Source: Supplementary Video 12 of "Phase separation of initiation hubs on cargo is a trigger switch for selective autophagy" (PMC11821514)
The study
The authors ask how the selective autophagy machinery is organised at the surface of its cargo, in living budding yeast, in vitro and in human cells. Atg11 is the scaffold protein that binds cargo receptors; Ape1 is a cytosolic protein cargo that assembles into a complex.

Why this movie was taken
It is one of twelve example time-lapses (Videos 1–12) of GFP–Atg11 in live yeast in rich conditions. Cells express BFP–Ape1 at endogenous level plus copper-inducible untagged Ape1 (50 µM CuSO4), which enlarges the Ape1 complex. Green is GFP–Atg11; BFP–Ape1 is not visible in the supplied frames. Some examples may come from a strain that also carries Vac8–mCherry (a vacuole membrane protein), not visible here. The frame is a very small crop (20 × 20 pixels), single panel, no printed clock or scale bar. The methods give 20 s between frames for the kymograph time-lapses; this is not stated for this file. The file has 133 frames but only about 35 distinct images, so frames repeat.

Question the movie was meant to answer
How is the GFP–Atg11 signal at the cargo distributed, and how does it behave over time?

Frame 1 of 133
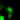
Budding yeast in rich medium run the Cvt pathway, a constitutive form of selective autophagy that delivers the enzyme Ape1 to the vacuole. From other work, Ape1 dodecamers condense into a cytosolic complex, the receptor Atg19 coats it and recruits Atg11 (PMC9108453), which binds Atg19 once it is phosphorylated. Atg11 then brings in Atg1 kinase and tethers Atg9 vesicles to start a membrane (PMC6687201), while Vac8 binds Atg11 and holds the cargo at the vacuole (PMC8664900). Copper-induced Ape1 enlarges the cargo, often beyond what a Cvt vesicle can enclose, which opens its surface to view. The experiment asks whether Atg11 spreads evenly over that surface or gathers into assemblies, and whether these move, merge or persist.

At the start, GFP–Atg11 is concentrated unevenly around what is probably one cargo. This file is a crop of the cell in Video 11, and that wider view, with Vac8–mCherry visible, joins the patches into one ring around a dark core, presumably Ape1. The moderate cluster lies against the vacuole membrane, with weaker signal trailing to a fainter patch on the same side. The very strong accumulation, cut by the crop edge here, is a compact spot on nearly the opposite side of the ring. The dim patch beyond the gap is only the end of a substantial Atg11 arc facing away from the vacuole, most of it outside the crop. Because BFP–Ape1 is not visible, the cargo boundary is still inferred, and each patch may contain several smaller assemblies.

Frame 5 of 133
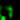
Atg11 now outlines much of a dark core, as expected if it stays at the surface of one large Ape1 cargo. The moderate cluster and the fainter patch it trailed toward have become a continuous band with a maximum at each end, and a weak arm curves from the band over the gap. The coat is still very uneven, which fits Atg11 gathering into assemblies on a receptor-covered surface with less Atg11 in between.

The strongest cluster has shifted toward the band by about a tenth of the rim's width, still separated from it by a dark stretch, while the moderate cluster at the vacuole has barely moved. In the wider view of this cell (Video 11), the far-side arc shifts the same way, which is why more of it shows here; its total Atg11 has not risen. Atg11 assemblies could be sliding over the cargo, but a partial roll of the cargo or a change in focus would look similar. This interval is a single real time step, so no merging or new recruitment can be claimed.

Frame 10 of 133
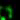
Atg11 now traces a more continuous rim around the dark core, while its strongest cluster persists in nearly the same place. This supports one large Ape1 cargo with Atg11 held at its surface. The band's upper maximum has softened, and more Atg11 extends from it into the arm over the core, with only faint signal linking the arm to the dim patch on the far side. The band's lower maximum sits slightly farther along the rim, but a dark stretch still separates it from the strongest cluster.

The two ends of the band spread in roughly opposite directions, which a simple rolling of the cargo does not easily explain. Atg11 assemblies probably shift or exchange locally on the receptor-covered surface, although changes this close to the pixel size could also come from focus or noise. Atg11 has neither evened out into a uniform coat nor collected into one cluster, and no fusion is visible.

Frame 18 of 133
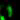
Atg11 on this side of the presumed cargo has drawn together into one compact band, so the more continuous rim of the last note was short-lived. The band's lower cluster weakened first, while Atg11 rose in the upper part and stayed in the arm. The arm then almost vanished as the upper part elongated and strengthened, and the faint far-side patch dimmed too. The likeliest reading is that Atg11 assemblies shift along the receptor-coated surface and partly coalesce. Exchange with cytosolic Atg11 could give the same pattern, and no discrete fusion is resolved.

The strongest cluster remains bright and near its earlier place, moving slightly away from the band, so the gap between them has widened and the two assemblies keep separate identities. Since the arm and far patch faded together, a tilt of the cargo or a focus change could explain part of the loss, although the persistent bright cluster argues against general dimming.

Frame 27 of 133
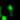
Atg11 in the band has concentrated into a single compact cluster at its upper end, which in the wider view of this cell (Video 11) lies against the vacuole membrane. That end rounded up first and then brightened, while the lower end thinned to a weak tail with a faint patch at its tip. The gain at the cluster is only about half of the loss along the band, so Atg11 moving along the receptor-coated surface and coalescing can account for part of this at most; release to the cytosol or movement out of focus probably adds to the loss. The Vac8-bearing membrane may favour gathering there, since in other work Vac8 binds clustered Atg11 (PMC8664900). The faint tip shows that the gathering is incomplete.

The strongest cluster has moved toward the band, mostly late in the interval, without joining it. The far-side arc shifted the same way, so the stronger far-side signal here, first an upper patch and then a line with two maxima, comes mainly from the arc moving into view rather than from Atg11 returning. Because both shifted while the compact cluster kept its place at the vacuole, the cargo may have turned or deformed against an anchored site, or its assemblies may have moved separately.

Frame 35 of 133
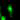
The strongest Atg11 assembly has reversed direction. It held its place early on, then its peak moved back along the rim away from the compact cluster, leaving a dim shoulder where it had been. This back-and-forth without joining looks more like confined wandering on the receptor-coated surface than steady travel toward a fusion site. In the wider view of this cell (Video 11) it also lost about a tenth of its signal, so the narrowing is not only an effect of the crop.

The compact cluster persists at the vacuole, but its lower side has lengthened into the tail and the separate tip patch has blended into that tail rather than being lost. Atg11 there has probably regrouped locally. On the far side, the arc dimmed slightly in the wider view and shifted a little outward, so its fading here is partly real and partly the arc leaving the crop. It remains a substantial band of Atg11.

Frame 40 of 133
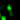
Atg11 in the compact cluster has tightened and shifted slightly along the rim, away from its tail and toward where the arm once lay. The tail's end has meanwhile broadened into a dim patch, joined to the cluster only by weak signal. Atg11 on this side is probably redistributing between a dense assembly and a sparse remnant, so the earlier gathering remains incomplete. Local exchange with cytosolic Atg11 could look the same.

The strongest assembly has refilled the shoulder facing the band without bridging the dark stretch. In the wider view of this cell (Video 11), the far-side arc shifted in the same sense around the core as both bright assemblies, each by roughly 5–10 degrees. A small roll of the Ape1 cargo therefore explains most of this step better than separate sliding. The far side looks faint here only because most of the arc lies outside the crop. This is a single real time step, so shifts this small remain close to the noise.

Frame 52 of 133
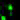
Atg11 in the compact cluster has consolidated further into a denser assembly, while the dark stretch still isolates it from the strongest one. The cluster first broadened, with a weak shoulder toward the core, then drew that shoulder in and brightened as its tail nearly disappeared. Local gathering of Atg11 over the receptor-coated surface is the likeliest cause.

The tip patch then reappeared, joined to the cluster by only a thin trace, without visible dimming of the cluster. Simple shuttling of a fixed amount of Atg11 therefore fits poorly; recruitment from the cytosol or a focus change could both contribute.

The cluster's peak has moved slightly outward while the strongest assembly stayed nearly still, so cargo rolling is a poor explanation. In the wider view of this cell (Video 11), the adjoining vacuole membrane shifted outward by a similar amount, so the cluster was probably carried with it. The far-side arc dimmed and partly recovered in that view but never disappeared, so the coat remains patchy without a gap there. No fusion is visible.

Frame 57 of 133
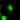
Atg11 on the band side of the presumed cargo has declined overall: the compact cluster is dimmer, and the tip patch that had just reappeared is gone. Only a short, weak tail remains attached to the cluster, whose peak sits slightly nearer that tail, with faint signal spreading toward the core. Because the cluster did not brighten as the tip vanished, the patch was probably not simply absorbed into it. Atg11 release to the cytosol or movement out of the focal plane are both possible. The tip's repeated coming and going suggests a sparse, unstable Atg11 population, or one near the edge of focus.

The strongest assembly stays bright and nearly in place, its signal filling in slightly on the side facing the band, which argues against uniform dimming or bleaching. The weak far-side signal just beyond it strengthens because the far-side arc shifted a little toward the core and gained slightly, as the wider view of this cell (Video 11) shows. The two main assemblies remain separate. This is a single real time step, so these small changes may be partly noise.

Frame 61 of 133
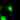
Atg11 on the band side has drawn into a tighter cluster, and a weak tip patch is back close to its earlier place, detached because the short tail between them has faded. The cluster's peak is brighter but its total signal is slightly lower, so a small transfer of Atg11 toward the tip is possible, as is exchange with the cytosol or movement through the focal plane. The patch's return argues against bleaching as the cause of its last loss.

The strongest assembly has dimmed on the side facing the band, and its peak has shifted toward the far side and the crop edge, continuing its back-and-forth wandering. It and the compact cluster moved a few degrees in the same sense around the core, so a small cargo roll may contribute, though the far-side arc did not turn with them. Far-side Atg11 shows a clearer upper patch here, but in the wider view of this cell (Video 11) the arc's total barely changed and it moved slightly outward. It did not clearly gain Atg11, and its contact with the strongest assembly is not evidence of fusion.

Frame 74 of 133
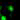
Atg11 keeps its two main assemblies around the presumed Ape1 core, and this interval is more fluctuation than net change. The compact cluster first dimmed by about a quarter and stretched along the rim, then regained nearly all of its signal with its peak at the outer, tail-side end. Recovery rules out bleaching as the main cause. In the wider view of this cell (Video 11), the strongest assembly and the far-side arc stayed steady during the dip, so a focus change of the whole cargo is unlikely; local exchange or a small tilt could explain it. The vacuole membrane moved outward by about as much as the cluster did, so the cluster was probably carried with it.

The tip patch stayed no more than a trace. On the far side, Atg11 blurred into a faint line and then returned as two patches while the arc's total changed little, which points to rearrangement along the arc. The lower part joined the strongest assembly more strongly for a time, but that link has weakened again, so the contact did not lead to lasting coalescence.

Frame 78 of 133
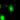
Atg11 has shifted between the strongest assembly and the far-side arc in a single time step, while the compact cluster kept its place at the vacuole. In the wider view of this cell (Video 11), the strongest assembly lost about a fifth of its signal as the arc beside it gained about a quarter, with little change in their sum. Atg11 moving along the receptor-coated surface from one to the other would fit, though a tilt that brings the arc into better focus could look similar. Within the crop, only the lost shoulder facing the band and a weak blur beside the assembly show this.

The strongest assembly also moved around the rim away from the band, farther than the compact cluster, so a rigid roll of the cargo does not explain it well. The upper far-side patch moved farther from the assembly. The compact cluster drew in its core-facing side and lengthened along the rim, and the tip patch is all but gone again.

The strongest assembly and the arc remain distinct maxima, so their renewed contact is not coalescence. The two main assemblies stay about a rim's width apart.

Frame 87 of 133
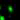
Both main Atg11 assemblies persist and stay apart, and the clearest change is the compact cluster's movement toward the core. In the wider view of this cell (Video 11), the vacuole membrane beside it moved the same way by a similar amount, roughly a tenth of the rim's width, while the strongest assembly moved much less and the far-side arc hardly at all. The cluster therefore probably follows the vacuole, as expected if Atg11 there is held by Vac8, rather than the whole Ape1 cargo drifting. The cluster tightened first as its outer side thinned, then ended broader here with a dimmer peak, so some local remodelling is possible.

The strongest assembly filled in toward the far side and crop edge only late. The far-side arc has lost some of the Atg11 it held at the start of the interval, yet the strongest assembly has not gained a matching amount, so absorption of the arc is not supported. The upper far-side patch settled back along the rim toward the strongest assembly, which again looks like local movement. No fusion is visible.

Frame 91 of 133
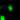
The Atg11 assemblies are still wandering locally around the presumed Ape1 core without joining. The strongest one has reversed again: its peak moved back slightly toward the band as it dimmed on the side facing the crop edge. The compact cluster shifted slightly along the rim, away from its tail, as its tail-side end weakened and its peak dimmed a little.

Both shifts run the same way around the core, so a small cargo roll could contribute. Simple sideways drift fits poorly, because the compact cluster did not follow the strongest assembly. In the wider view of this cell (Video 11), the far-side arc dimmed by about a fifth, mostly in its lower part, while the strongest assembly gained a little. Atg11 may have passed between these neighbours, but the gain is too small to match the loss, so exchange with the cytosol or focus probably contributes. A roll alone would not change these amounts.

Weak Atg11 still links the strongest assembly to the arc, and the two remain distinct. With a single real time step here, such small shifts may be partly noise.

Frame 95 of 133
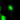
The strongest Atg11 assembly has moved slightly toward the band and regained its shoulder there while its opposite side dimmed. In the wider view of this cell (Video 11), the far-side arc shifted toward the band by about the same amount rather than along the rim. A small sideways drift of this part of the cargo therefore fits better than a roll. The compact cluster moved much less, with its peak slightly away from the tail, so it may be held at the vacuole while the rest shifts.

Drift does not readily explain why the compact cluster tightened and brightened as its tail-side end shrank, so local gathering of Atg11, exchange or focus probably contributes. The lower far-side patch stands out more beside the strongest assembly, mainly because the arc has moved into view; its total has hardly changed. The patch and the assembly remain distinct, so it had not been absorbed.

The tip patch is only a trace, and the dark stretch still separates the two main assemblies.

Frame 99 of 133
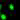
The Ape1 cargo has probably drifted slightly as a whole, carrying its Atg11 assemblies with it. In a single step, the compact cluster, the strongest assembly and the far-side Atg11 all shifted roughly the same way, by up to a tenth of the rim's width for the two main assemblies. In the wider view of this cell (Video 11), the vacuole barely moved, so the cargo shifted relative to it while the compact cluster stayed at its membrane.

The shift brings more of the strongest assembly into view, revealing a compact, rounded accumulation rather than the end of a long band.

The far-side patch is also brighter, and only part of this comes from entering the crop: in the wider view, the upper part of the arc strengthened markedly and became its brightest point. Drift alone does not explain that, so Atg11 probably redistributed along the arc, although a tilt or focus change could add to it. The compact cluster lengthened slightly along the rim, and the tip patch remains a trace. The two main assemblies remain separate.

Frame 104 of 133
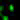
The strongest Atg11 assembly has made its largest single move so far, about 25 degrees around the presumed Ape1 core toward the band side, nearly a quarter of the rim's width. The compact cluster turned only a few degrees in the opposite sense, so a rigid roll of the cargo cannot explain this. Both assemblies, and in the crop the upper far-side patch, also shifted back along the axis of the last step, so a small return drift of the cargo probably contributes. The rest suggests that Atg11 slid or exchanged on the receptor-coated surface, or that the cargo deformed.

The assembly also dimmed by about a quarter in the wider view of this cell (Video 11), where it is wholly visible, so its dimmer look is not just the crop. Loss of Atg11 or a focus change could cause it. The far-side arc moved inward into the crop and dimmed as a whole, although it looks broader here. As the strongest assembly moved off, the lower far-side patch stayed behind as a distinct site, joined to it only by weak signal, which again argues that their contact was not fusion. The tip patch stays a trace, and the two main assemblies remain separate.

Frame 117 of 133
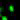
The strongest Atg11 assembly has drifted part of the way back toward the far side, recovering less than half of its excursion, and the presumed Ape1 core still separates it from the compact cluster. It shifted and broadened first, then brightened, and moved farther in the last step. The compact cluster brightened too, its peak slipping slightly toward its tail side. These two shifts share a sense around the core, so a small cargo roll could contribute. However, the far-side Atg11 moved the opposite way, toward the strongest assembly, as its upper patch dimmed, which a rigid roll cannot explain. Local Atg11 movement or exchange on the receptor-coated surface probably adds to it.

In the wider view of this cell (Video 11), the strongest assembly's signal rose by nearly half, far more than the far-side arc lost. Recruitment from the cytosol or a return to focus is therefore more likely than transfer from the arc alone. The lower far-side patch stayed distinct, its weak link to the strongest assembly fading in the last step even as that assembly approached. Proximity alone therefore did not lead to visible coalescence.

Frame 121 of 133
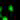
The Atg11 assemblies are still shifting locally around the presumed Ape1 core, and the two main ones stay apart. The compact cluster has thinned on its outer, tail-side flank and filled in toward the core, ending dimmer. The strongest assembly has narrowed here, its peak moving slightly back toward the band. These shifts run in opposite directions sideways, so simple drift of the cargo fits poorly. A small roll is no better, because in the wider view of this cell (Video 11) the bulk of the far-side Atg11 shifted away from the strongest assembly instead of following it. Local movement or exchange of Atg11 on the receptor-coated surface probably contributes.

On the far side, Atg11 has drawn back from the core into a narrower line, brightest in its upper part, with little change in its total. The weak link between the lower patch and the strongest assembly is slightly stronger. Because that link has come and gone before, it looks more like sparse Atg11 between separate sites than the start of fusion. With a single real time step here, focus or noise could account for part of this.

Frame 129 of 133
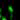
Atg11 on the band side has spread back along the rim of the presumed Ape1 core, partly undoing its gathering into the compact cluster. The cluster first lengthened obliquely and brightened, then dimmed as its tail regrew and the tip patch returned, now reaching the crop edge. Loss beside gain fits Atg11 moving outward from the cluster along the receptor-coated surface, though the tip has returned before without such dimming, so recruitment from the cytosol or a focus change could contribute.

Meanwhile the strongest assembly slipped toward the crop edge and the far side, and the far-side patches shifted toward that same edge. A slight drift of the whole cargo probably explains much of this and hides part of the strongest assembly. In the wider view of this cell (Video 11), that assembly also lost about a quarter of its signal early in the interval while its peak stayed as bright, so it became more compact. Drift cannot explain the new tail, nor the far-side Atg11 dimming and then recovering, most clearly in the lower patch. The main assemblies remain separate.

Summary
In yeast, Ape1 condenses into a cytosolic cargo recognised by the receptor Atg19, which recruits Atg11 (PMC9108453). From other work, Atg11 tethers Atg9 vesicles (PMC6687201) and brings in Atg1 kinase, while Vac8 binds Atg11 and holds the cargo at the vacuole (PMC8664900). Excess Ape1 enlarges the cargo, exposing its surface as a rim of Atg11 around a dark core. This file is a crop of the cell in Video 11, whose wider view shows the whole rim and the Vac8–mCherry-marked vacuole.

Atg11 began unevenly distributed (frame 1) and briefly formed a more continuous rim (frames 5–14). Between frames 18 and 52, Atg11 beside the vacuole gathered into a compact cluster, which persisted to the last frame shown (129). The strongest assembly, nearly opposite, wandered back and forth along the rim, most strongly between frames 99 and 104. A third population, an arc facing away from the vacuole, persisted throughout with changing brightness; its coming and going in the crop is partly the arc crossing the crop edge. The tip patch beside the cluster faded and returned. By frame 129 the cluster had partly spread back along the rim. The two main assemblies stayed about a rim's width apart and never merged.

The file holds 31 real time points. If these are 20 s apart, the movie spans about 10 minutes.

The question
The movie answers much of it. Atg11 is distributed as discrete, unequal assemblies, not as a uniform coat: two bright ones stay apart in frames 1, 35, 74, 95 and 129, with a weaker arc and patches between them. The assemblies are dynamic. Frames 10–27 show gathering into a compact cluster at the vacuole, frames 27–40 show reversing movement of the strongest assembly, and frames 99–104 show it moving about 25 degrees around the core while the cluster hardly moved.

That last step cannot be a rigid roll, but the movie does not prove sliding along the surface, because cargo deformation, focus and exchange with cytosol remain possible. Ape1 is not visible, so the cargo is inferred from the ring. No fusion is resolved, and the low resolution limits any count of assemblies.

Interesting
1. The compact cluster forms and stays where the cargo meets the vacuole, and its sideways position follows the membrane (frames 61–87), while the strongest assembly's does not. Vac8 may anchor this assembly and leave others free to wander. Confidence is moderate for the location and low for the cause, since this is one cell and both signals drift slowly. Repeating the imaging in vac8 mutants, or with an Atg11 that cannot bind Vac8, would test it.

2. The strongest assembly and the neighbouring far-side arc stay distinct although weak Atg11 links them (frames 70–121), and at frame 78 one gained about as much as the other lost. They may exchange Atg11 through the sparse surface pool without merging. Confidence is low, because a tilt or focus change could alter both. Fast volumetric imaging plus FRAP of one assembly would separate exchange from focal movement.

3. Gathering looks partly reversible: Atg11 drew together by frame 27, but the cluster's tail regrew as it dimmed by frame 129. Assemblies may stay fluid until a membrane-forming site is fixed. Confidence is low. Co-imaging Atg1, Atg9 or Atg8 would show whether recruitment stabilises them, and atg1 or atg9 mutants whether it is required.

